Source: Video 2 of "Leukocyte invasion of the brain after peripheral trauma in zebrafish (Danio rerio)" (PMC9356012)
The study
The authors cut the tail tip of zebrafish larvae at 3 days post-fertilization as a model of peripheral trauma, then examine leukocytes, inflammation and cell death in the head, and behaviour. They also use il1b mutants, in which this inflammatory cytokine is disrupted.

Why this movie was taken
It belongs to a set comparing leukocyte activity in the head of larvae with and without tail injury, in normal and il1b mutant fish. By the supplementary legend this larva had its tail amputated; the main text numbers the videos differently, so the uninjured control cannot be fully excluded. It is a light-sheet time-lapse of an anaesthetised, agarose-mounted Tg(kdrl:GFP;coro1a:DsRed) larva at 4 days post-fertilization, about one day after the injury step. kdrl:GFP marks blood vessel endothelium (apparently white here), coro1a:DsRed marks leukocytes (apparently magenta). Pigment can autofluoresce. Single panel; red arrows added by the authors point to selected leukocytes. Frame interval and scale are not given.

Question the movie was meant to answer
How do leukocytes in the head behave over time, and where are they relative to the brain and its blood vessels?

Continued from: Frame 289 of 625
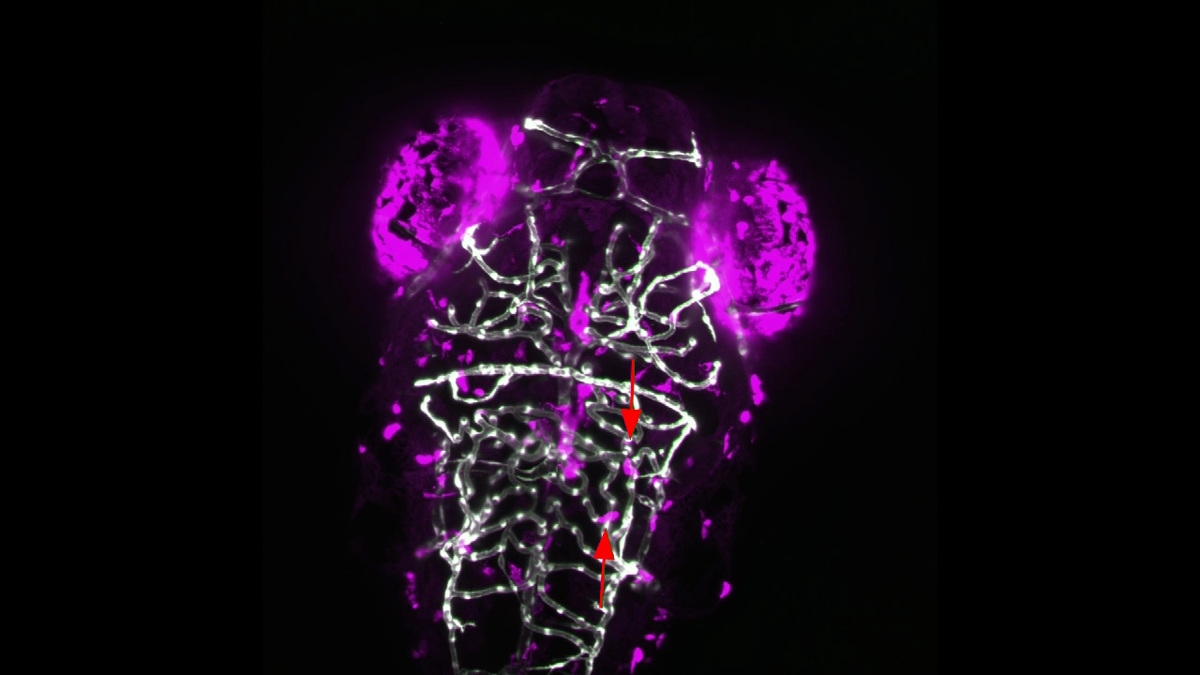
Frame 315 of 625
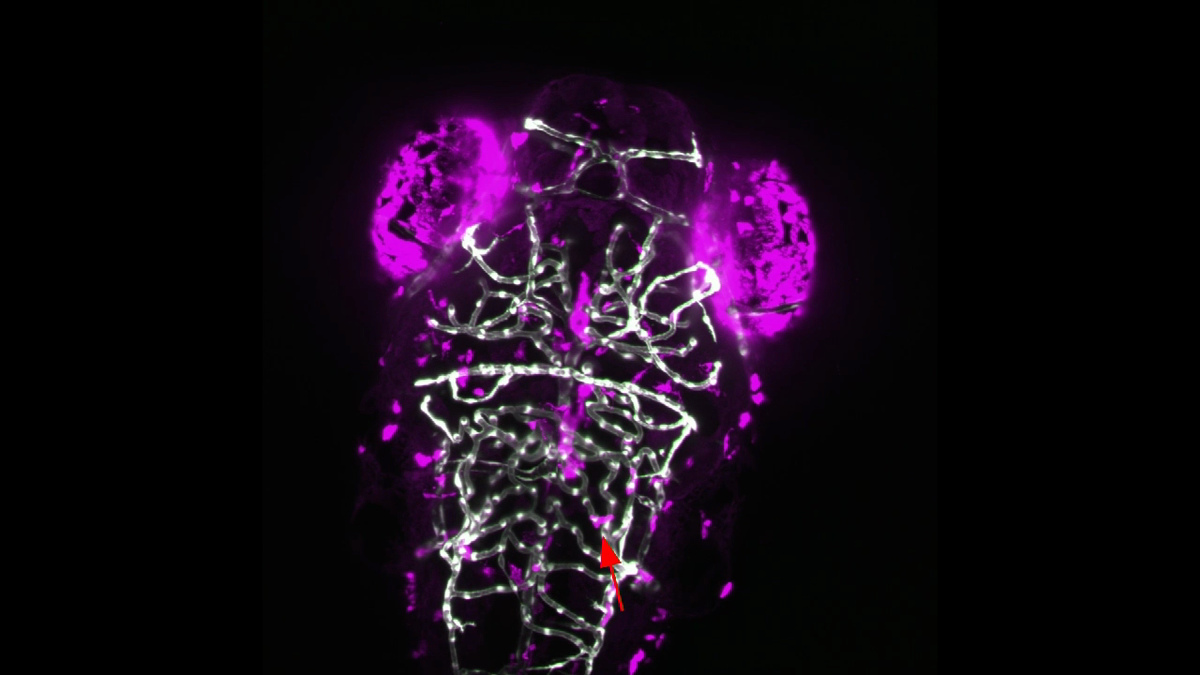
The tracked hindbrain leukocytes resume movement, each using the vessels in a different way. The two arrowed ones keep nearly the same shape until about frame 302. The upper cell then narrows and slants, and by 315 it appears farther back as a thin strip with a compact end along the longitudinal vessel. This is probably the same cell despite the loss of its arrow, and its stretched shape fits continued crawling along the tube, inside or outside.

The lower cell becomes irregular by 306, then forked by 315, its body slightly nearer the midline with a short limb pointing backward. Competing actin-driven protrusions could produce this, but so could a cell moulded to a small vessel junction. It still touches the vascular network, so entry into brain tissue is unproven.

Across the midline, the former flank leukocyte now lies wholly on the inner face of the lateral vessel junction, beside the hindbrain space it has been approaching.

Patches on that side's lateral vessels appear at about 303 and are lost by 315, when an elongated leukocyte appears along the posterior longitudinal vessel, again compatible with brief intravascular passage. Most midbrain cells stay local.

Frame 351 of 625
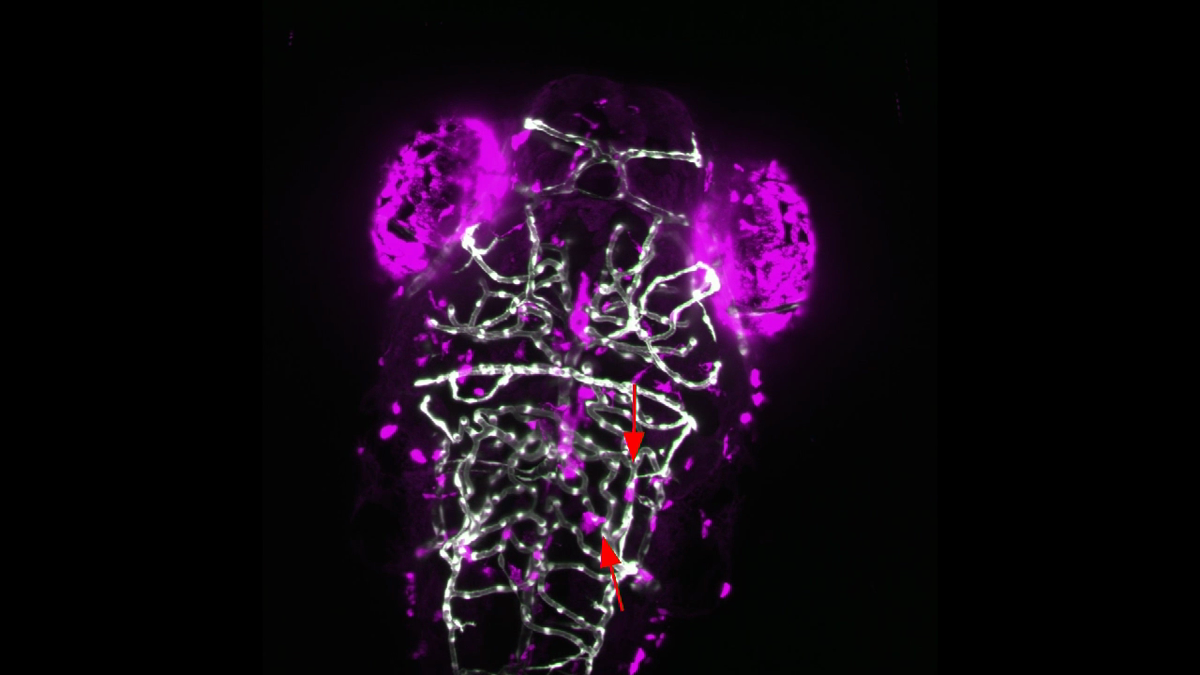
The lower arrowed leukocyte now makes its clearest move toward the midline. Its forked shape persists to about frame 326, shifts inward by 327 to 338, and from 339 the cell is a broad, irregular body in the gap between the more lateral vessels and the end of a medial one. A wide, angular cell that no longer fits any narrow tube weakens the idea of a connecting vessel moulding it, and favours actin-driven spreading in the tissue between vessels. Projection still cannot show whether it has entered brain tissue or ever crossed a vessel wall.

The upper leukocyte, arrowed again from 321, shortens by 327 into a compact plug slightly farther back on the longitudinal vessel, then holds there. This supports its identity and its stop-and-go crawling along the tube.

Across the midline, the leukocyte on the inner face of the lateral vessel junction begins to extend toward the hindbrain space. The elongated cell on the posterior vessel is gone by 327. Rounded cells appear over vessels near the midline at the last time point, from 339, again compatible with blood-borne cells.

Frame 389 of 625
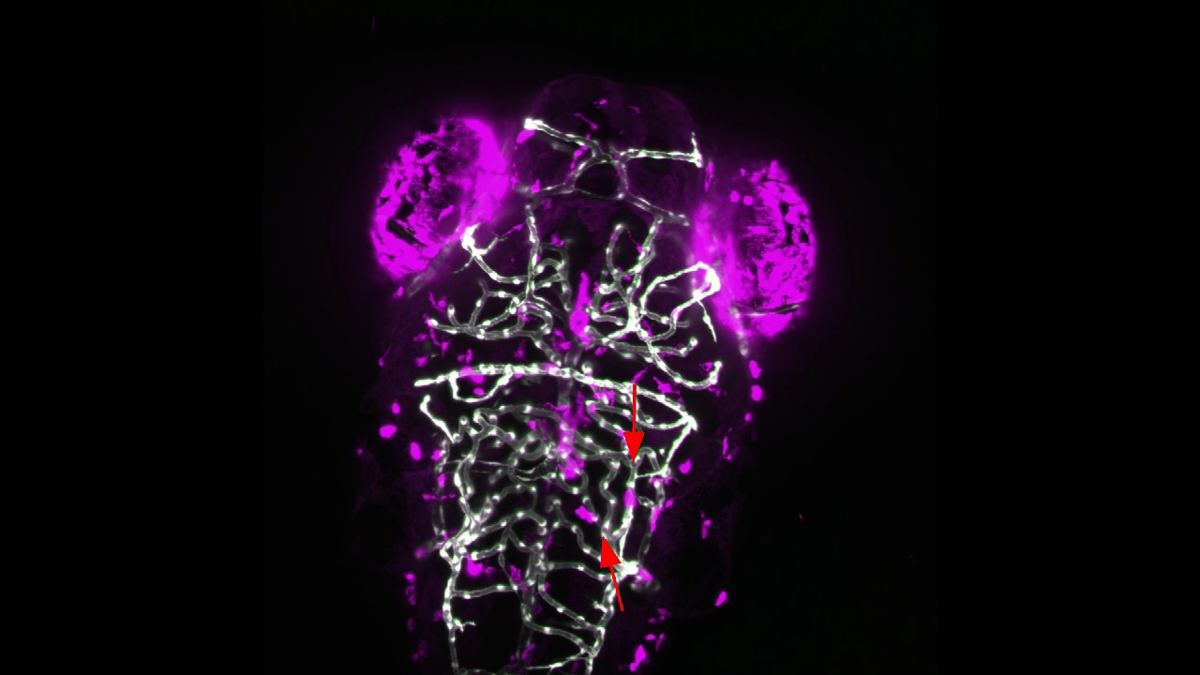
The lower arrowed leukocyte completes a step toward the midline, and a second leukocyte enters the hindbrain space from the other side. By frame 353 the arrowed cell's broad, angular body has drawn into a short oblique bar in the gap between vessels, and it changes little after that. Spreading followed by contraction and a small displacement fits actin-driven crawling with rear retraction. With its body clear of the longitudinal vessel, a tissue position is more likely, though projection still hides depth.

Across the midline, the former flank leukocyte pushes a swollen end off the inner face of the lateral vessel junction from 365, trailing a thin stalk, and by 389 its rounded body lies in the avascular gap. This is probably a leading lobe pulling the rear through a tight passage.

The upper leukocyte slips backward only slightly and lengthens along its vessel. Beside the midline behind the transverse vessel, a rounded leukocyte stretches outward.

Faster traffic continues. Patches at the junction ahead of the upper cell show only at 353–364. Rounded cells over two vessels near the midline are absent then, but one lies near each former site at 365–376, so successive cells, rather than one adherent pair, probably stop there.

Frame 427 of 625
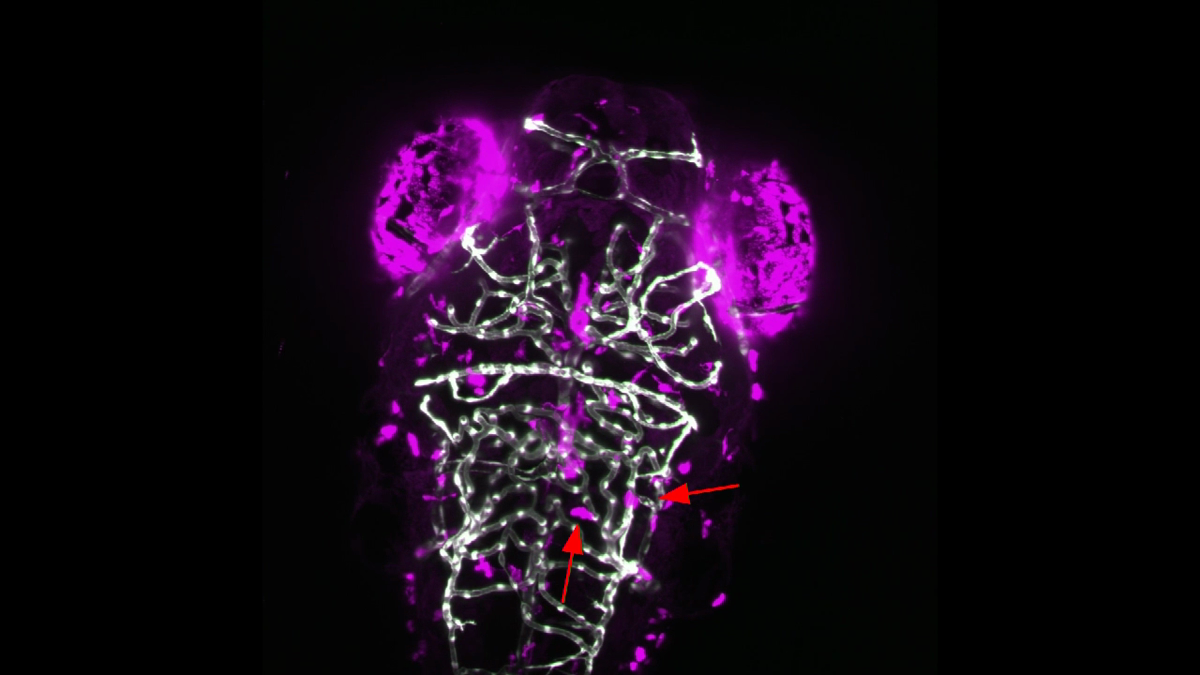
Two leukocytes are now reshaping in the spaces between hindbrain vessels, one on each side. The arrowed cell in the gap near the midline is mainly repolarising: its oblique bar turns crosswise, and by frame 427 it has a broad end toward the midline and a narrower end toward the vessel it left, with only a slight medial shift. Across the midline, the leukocyte that came through the lateral vessel junction spreads, then becomes multilobed and moves inward, as if exploring the tissue with several competing protrusions. Separation from the large vessels favours a tissue position for both, though depth remains hidden.

The other tracked leukocyte, apparently the target of the new lateral arrow, stays on its vessel almost unchanged, a pause that implies firm adhesion or confinement.

Behind the transverse vessel, the leukocyte that stretched away from the midline gathers into a compact body beside a fine branch. Patches along the adjoining vessel loop are seen only up to 414, compatible with brief luminal passage. On the opposite side, the large leukocyte within the vessel loop, recently tucked against the transverse vessel, comes fully back into view. Most midbrain cells stay local.

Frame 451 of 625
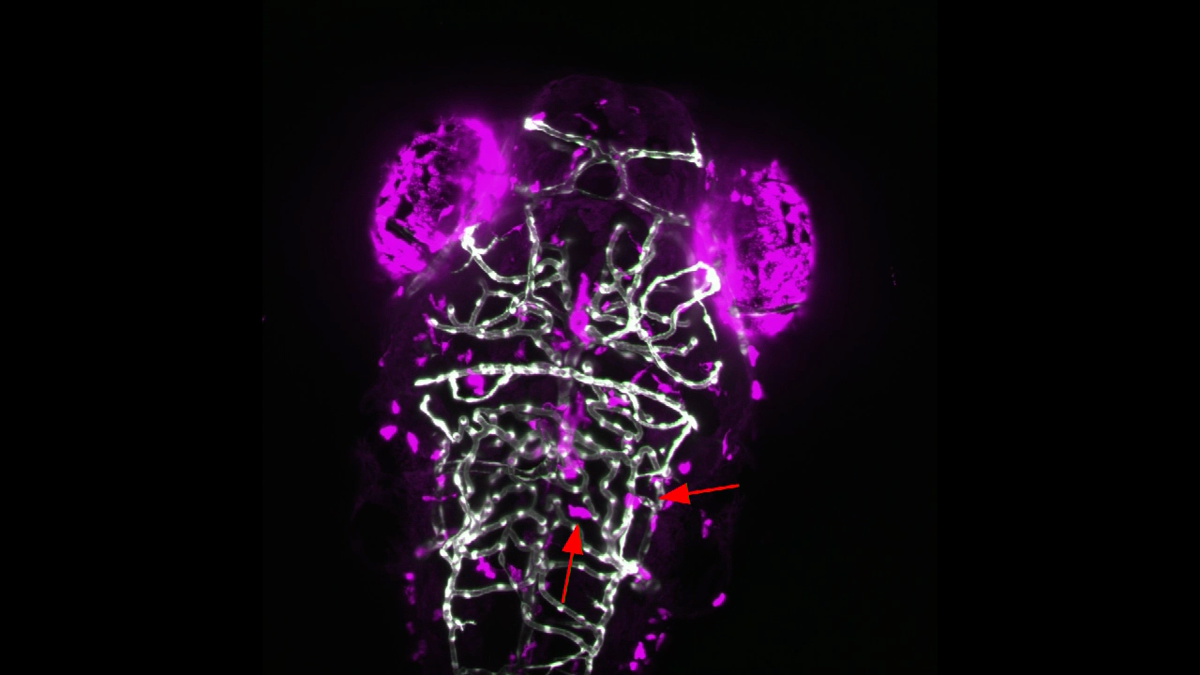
The tracked hindbrain leukocytes are changing shape with little travel, as expected when actin remodelling and contraction continue while migration slows. The cell in the gap near the midline loses its broad-front, tapered-rear outline by about frame 439 and becomes blockier, shifting only slightly toward the midline, so the polarity described was short-lived. It remains separate from the longitudinal vessel, still compatible with a tissue position.

The leukocyte on that vessel shortens and broadens toward a small lateral branch where the two tubes meet. It may be probing the branch or being moulded by the junction, inside or outside the lumen.

Behind the transverse vessel, the compact leukocyte beside the fine branch becomes angular and starts to lengthen. On the opposite side, the large leukocyte inside the vessel loop comes into contact with a smaller, stationary one, so the two outlines begin to merge. The multilobed posterior cell partly draws in its lobes but keeps edging inward. Vascular traffic is light, with only faint patches over vessels near the midline at 439–452, and most midbrain cells stay local.

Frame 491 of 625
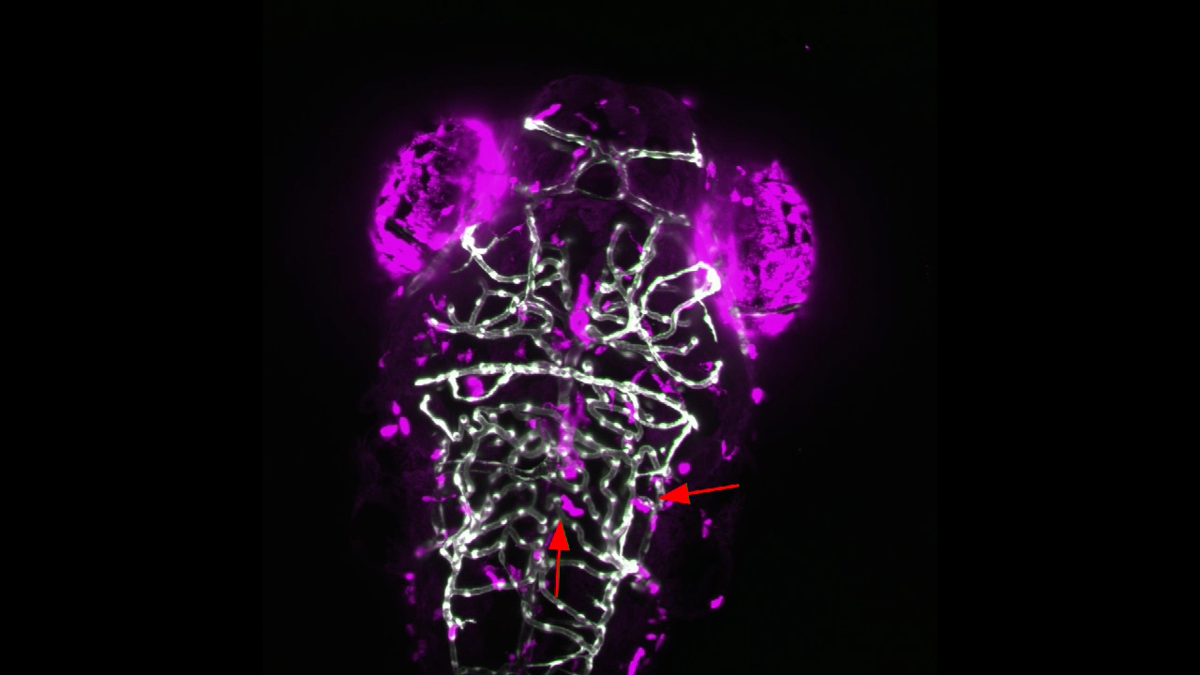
The leukocyte held at the vessel junction has now chosen the side branch. It widens across the junction by frame 458, then draws its body off the longitudinal vessel and by 491 lies along the small lateral branch. This supports probing of the branch followed by crawling into or along it, away from the midline, although the projection cannot show which side of the wall it is on.

The leukocyte in the hindbrain gap migrates steadily. It lengthens and bends, then tilts and edges forward and medially by about a third of its length, until its front nears the tip of a more medial vessel. Extension followed by modest displacement fits actin-driven crawling through tissue between vessels.

Behind the transverse vessel, another leukocyte elongates outward and backward along the same fine branch that the first arrowed cell followed, so that vessel may be a preferred track.

Brief vascular traffic returns: a long signal matching a posterior vessel near the midline is seen only at 453–464, and patches over other vessels at 471 are gone by 478. Across the midline, the multilobed posterior cell creeps backward and inward. In front of the forebrain, a flank leukocyte lengthens from the eye region toward the midline, while most midbrain cells stay local.

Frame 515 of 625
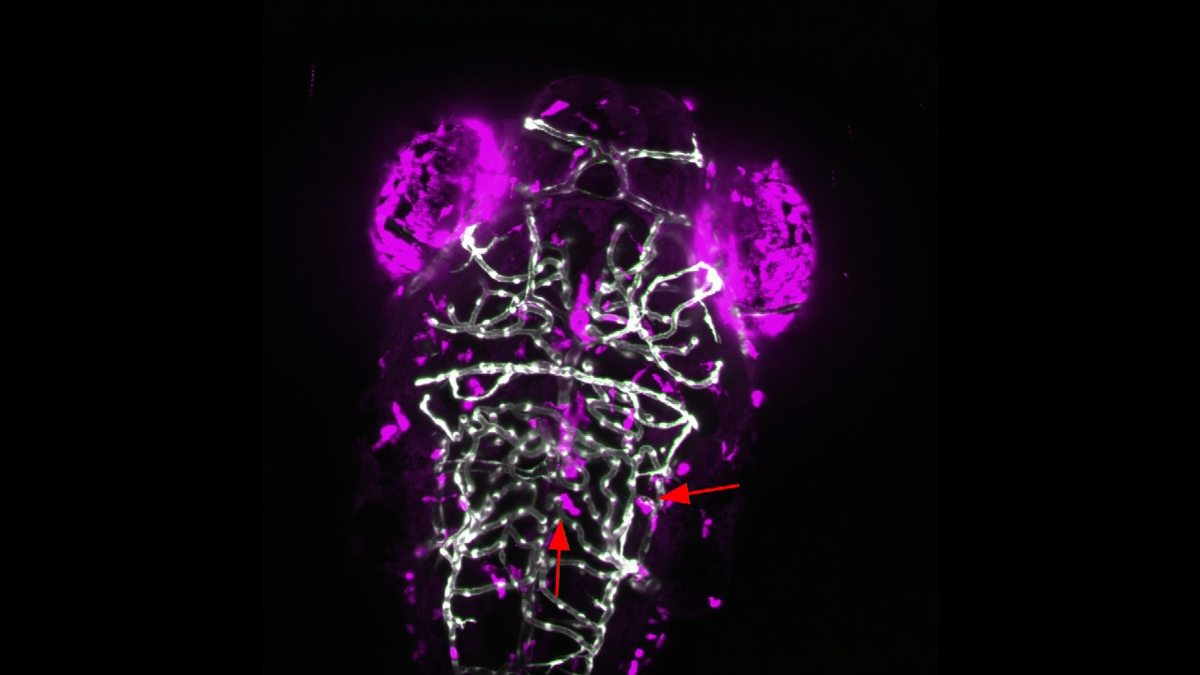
Leukocytes here show two modes of behaviour again: rapid passage along vessels and slow crawling between or beside them. From about frame 503 a smooth coro1a-positive crescent lies on a curved hindbrain vessel beside the midline, and further patches line a loop behind the transverse vessel and other tubes; all are gone by 515, leaving their vessels intact. This repeats the early crescent's behaviour and again fits blood-borne cells moulded by the lumen and carried on by flow.

Behind the transverse vessel, the leukocyte following the fine branch becomes two-lobed and then shifts into the space enclosed by the neighbouring loop. Across the midline, the large leukocyte inside the other loop, in contact with the small stationary one, passes back over the loop's wall, so that by 515 a body lies behind it. Moving sideways past an intact tube argues against a luminal position for this cell, though depth is hidden.

The leukocyte in the hindbrain gap tilts and edges slightly toward the midline near the medial vessel tip, and the one on the side branch advances a little along it. Across the midline, the posterior multilobed cell now overlaps a cross-vessel. Flank leukocytes bunch together, while most midbrain cells stay local.

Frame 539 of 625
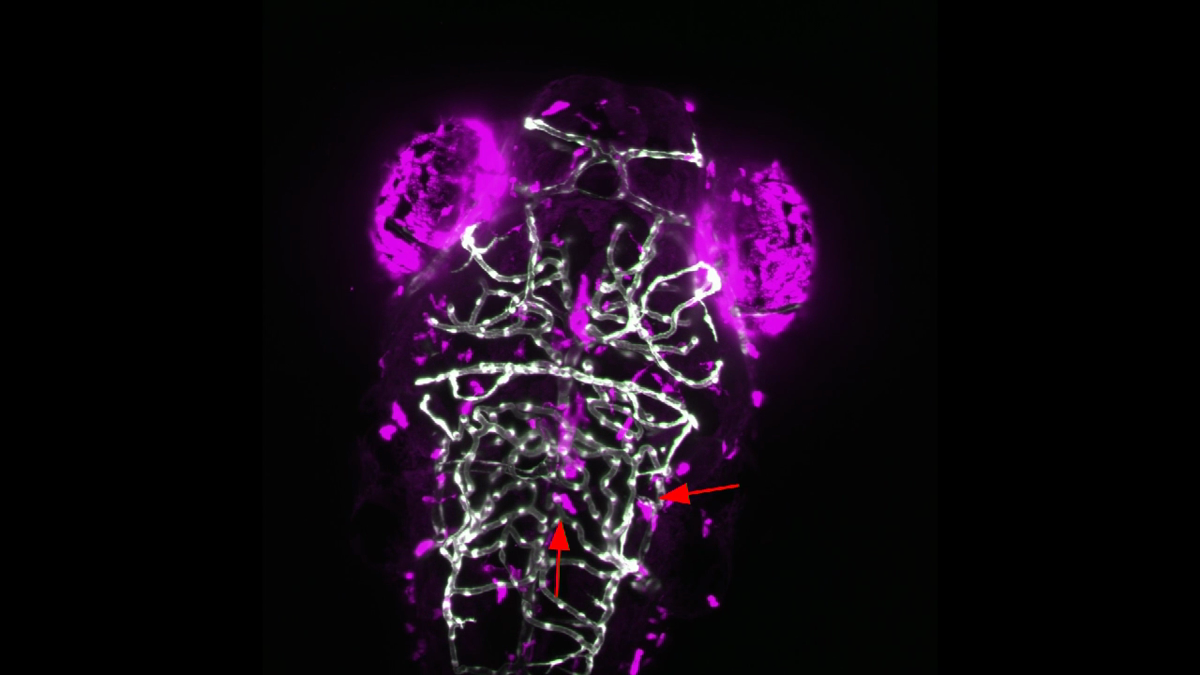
Leukocytes around the hindbrain keep crawling in short steps while the vascular network stays fixed. Behind the transverse vessel, the leukocyte that crossed back over the vessel loop lengthens behind it, leaving a smaller body inside; a thin, dim bridge between them could be missed. Across the midline, another leukocyte draws out into a slanted rod across the space inside its loop.

The arrowed gap cell makes one of its larger recent steps, moving toward the midline and slightly forward while overlapping the tip of the medial vessel. The other arrowed cell draws off its side branch into a wedge pointing toward the lateral vessel, where the narrow leukocyte that has stayed there throughout still sits. The posterior leukocyte slides past the cross-vessel and contracts into a wedge, most of it now behind the tube.

At the hindbrain's edge, a bright, elongated cell appears at the last recorded time point beside a faint, blurred signal that has been there all along; one sighting cannot tell a blood-borne arrival from a cell rising from depth. A patch on a nearby vessel is lost by 527, compatible with passage in flow. Most midbrain cells stay local.

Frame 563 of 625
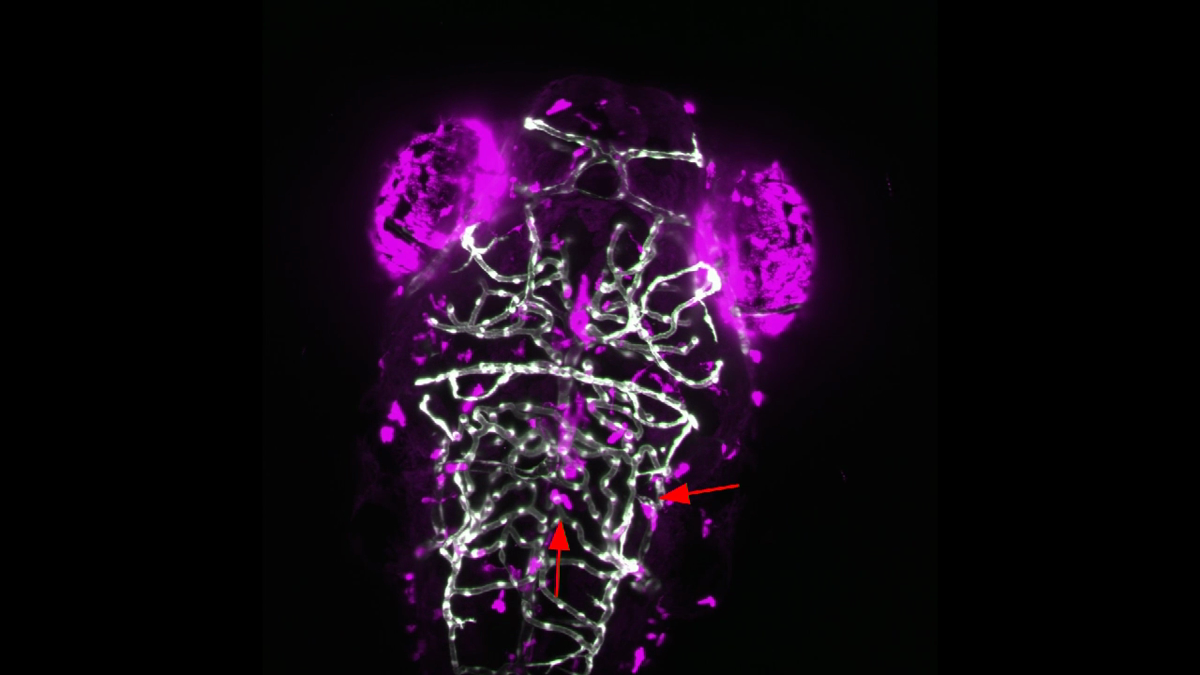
Leukocytes in the hindbrain keep repolarising while short-lived cells pass along the vessels. The bright cell at the hindbrain's edge is gone by frame 541, leaving only the faint, blurred signal beside it. A blood-borne cell caught once fits, though it could have moved out of the imaged depth.

New coro1a signal lies along a posterior vessel near the midline at about 541–552, and at the next time point a patch occupies a different place on the same vessel, while a short block appears on a fine lateral cross-vessel. Changing positions favour passing or successive cells over one lodged in the lumen.

The posterior wedge-shaped cell shifts backward clear of its cross-vessel and becomes a lobed body on a narrow stem, probably a protruding front with a trailing rear. It now lies in a gap without labelled vessels, so a tissue position is likely. Behind the transverse vessel, the slanted rod shortens and turns more crosswise. The arrowed gap cell bends into two lobes around the medial vessel tip, edging only slightly inward. Its lateral counterpart narrows toward the lateral vessel and now touches the stationary leukocyte there. Most midbrain cells stay local.

